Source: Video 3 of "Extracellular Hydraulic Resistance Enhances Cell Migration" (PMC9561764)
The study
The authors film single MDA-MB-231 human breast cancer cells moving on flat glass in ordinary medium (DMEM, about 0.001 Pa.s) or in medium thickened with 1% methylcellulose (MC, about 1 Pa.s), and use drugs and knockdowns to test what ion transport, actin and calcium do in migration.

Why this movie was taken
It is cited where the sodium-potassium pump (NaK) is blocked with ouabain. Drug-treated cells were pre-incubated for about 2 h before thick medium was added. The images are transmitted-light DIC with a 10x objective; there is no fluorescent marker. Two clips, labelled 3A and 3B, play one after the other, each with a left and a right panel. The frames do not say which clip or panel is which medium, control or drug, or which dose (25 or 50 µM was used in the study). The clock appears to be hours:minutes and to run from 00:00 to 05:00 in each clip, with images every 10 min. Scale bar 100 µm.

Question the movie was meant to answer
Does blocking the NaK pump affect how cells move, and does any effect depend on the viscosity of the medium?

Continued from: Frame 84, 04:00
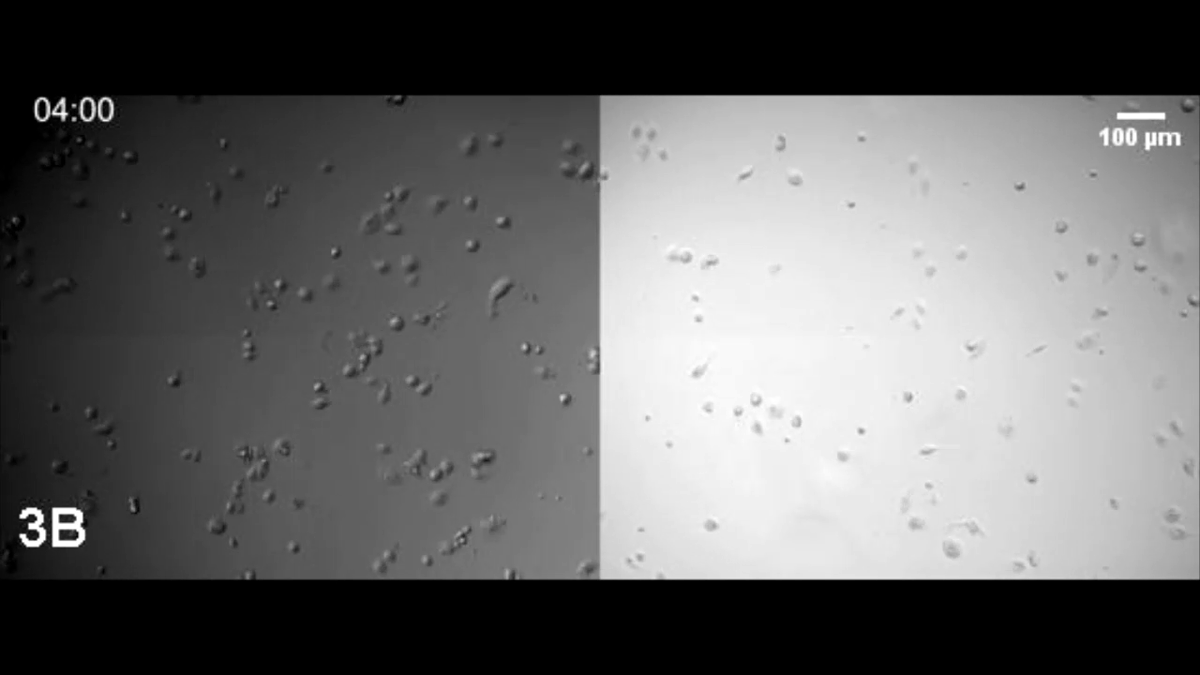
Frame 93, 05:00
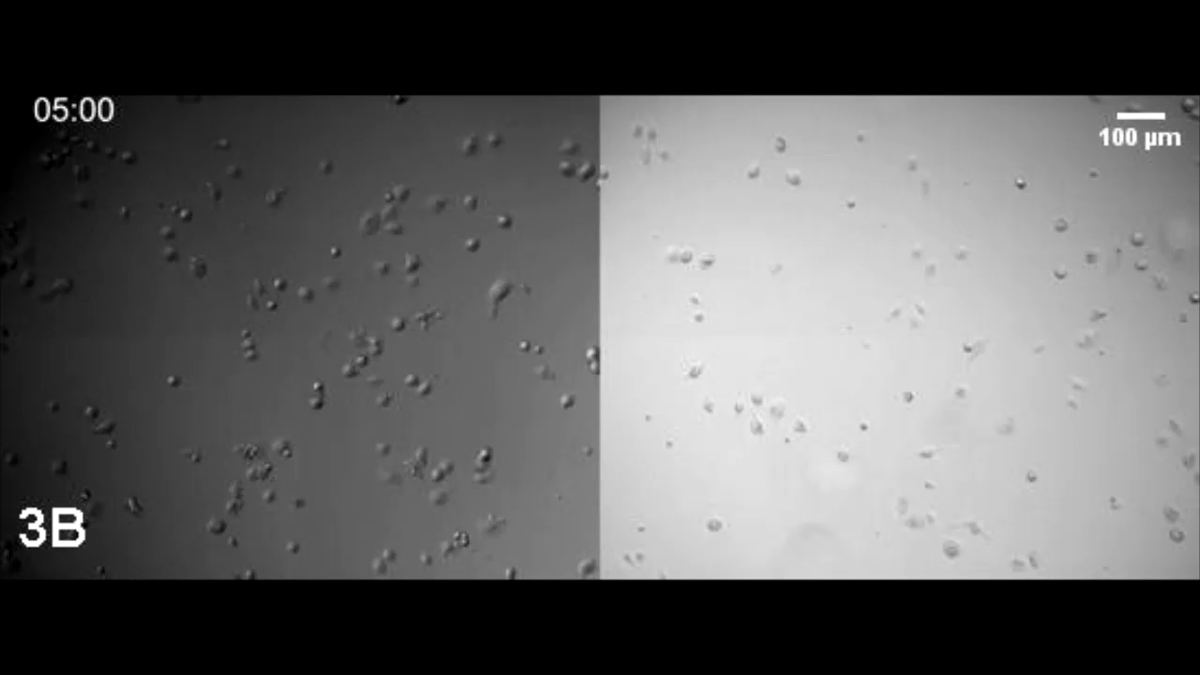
Cells end the clip still extending and retracting without sustained travel. On the right, the upper-left spindle rounds up by 04:40, and the tailed mid-field cell loses its tail between 04:40 and 05:00 with little displacement, probably through myosin-driven retraction as adhesions release. Other protrusions last: the lower cell holds its two opposed processes, and the respread mid-field cell keeps its flat sheet to 05:00. In the loose lower group, a round cell flattens and broadens from about 04:40, while a small neighbour moves about 30 µm to lie against it. On the left, the curved cell stays elongated at about 90 µm with its tail, and the teardrop cell below the mid-field cluster becomes compact and lumpy.

Both 3B populations thus keep working actin and adhesion, yet hardly any cells travel: over the clip the median shift is about 4 µm per hour on each side, near the tracking error, against about 15 µm per hour on the right and 5 µm per hour on the left of 3A. If the right is the thick medium in both clips, its cells respond to viscosity in 3A but not in 3B. That would fit pump block in 3B removing the response, but the treatment is unlabelled, so this is a guess.

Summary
MDA-MB-231 cells crawl by actin-driven protrusion, adhesion to glass and myosin-driven retraction, while the NaK pump maintains the Na+ and K+ gradients behind volume, voltage and ion exchange. In 3A, right-hand cells began flatter and crawled throughout, by a median of about 15 µm per hour: a crowded group reshuffled and a mid-field row scattered by 04:00. Three round mid-field cells split in two at 01:30 to 01:50 and respread, and another split at 04:50, probably all divisions. Left-hand cells began rounder and shifted about 5 µm per hour, near the tracking error, although a mid-field string flattened into a chain from about 03:00. In 3B, both populations mixed round and spread cells and stayed put for five hours, shifting about 4 µm per hour on each side. They were not inert: right-hand cells retracted, re-extended by 02:40 and partly retracted again by 05:00, and one probably divided by 01:50; on the left, an arched cell shortened by 02:40 and re-extended by 04:00. Working protrusions in 3B rarely produced travel.

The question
Partly. In 3A right-hand cells move about three times as far as left-hand ones, in every part of the clip; in 3B the sides do not differ and both barely move. The panels are probably thin medium on the left and thick on the right: in 3B round bodies appear on bare glass for single images only on the left, as floating cells should in thin medium, and the same one-sided pattern runs through the study's Videos 1 and 4. Clip 3A itself has too few such bodies to tell. In Video 1 the right side also moves further (about 13 against 8 µm per hour), and elsewhere MDA-MB-231 cells move faster on glass in methylcellulose-thickened medium (PMC13308595). On this reading 3A shows the normal viscosity response and 3B lacks it, so if 3B is the ouabain clip, pump block removes the response. The drug assignment remains an inference: nothing is labelled, each condition is one field, density and starting shape differ, and automatic tracking loses some cells. The movie shows different motility; it cannot by itself say that ouabain caused it.

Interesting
1. Several 3B cells extend and retract without relocating. Polarity or adhesion turnover may fail while actin assembly continues. I am confident of the behaviour, not the cause. Test by tracking cells while imaging actin and paxillin, with ouabain washout or an ouabain-resistant pump.

2. Round cells in 3B show no measurable progressive swelling (median diameter about 26 µm on the left and 21 to 22 µm on the right, at both start and end), and they stay attached. Ouabain at 1 µM already curbs pump-linked glycolysis in this line, and pump inhibition raises its intracellular Na+ (PMC11119389); in kidney epithelial cells micromolar ouabain causes detachment (PMC6539428). If these cells are pump-blocked, swelling may have finished during pre-incubation, or chloride efflux or cortical tension might limit it. Confidence is low, because 10x DIC cannot measure volume. Test with fluorescence-exclusion volumetry plus Na+ and K+ measurements from before drug addition.

3. Left-hand 3A cells form a thin, nearly continuous chain from about 03:00 that persists to 05:00. Cells may be following contacts or matrix left by neighbours, although chance alignment is possible. I am moderately sure of the chain and unsure of the mechanism. Test with higher-resolution imaging, fibronectin staining and sparser plating.

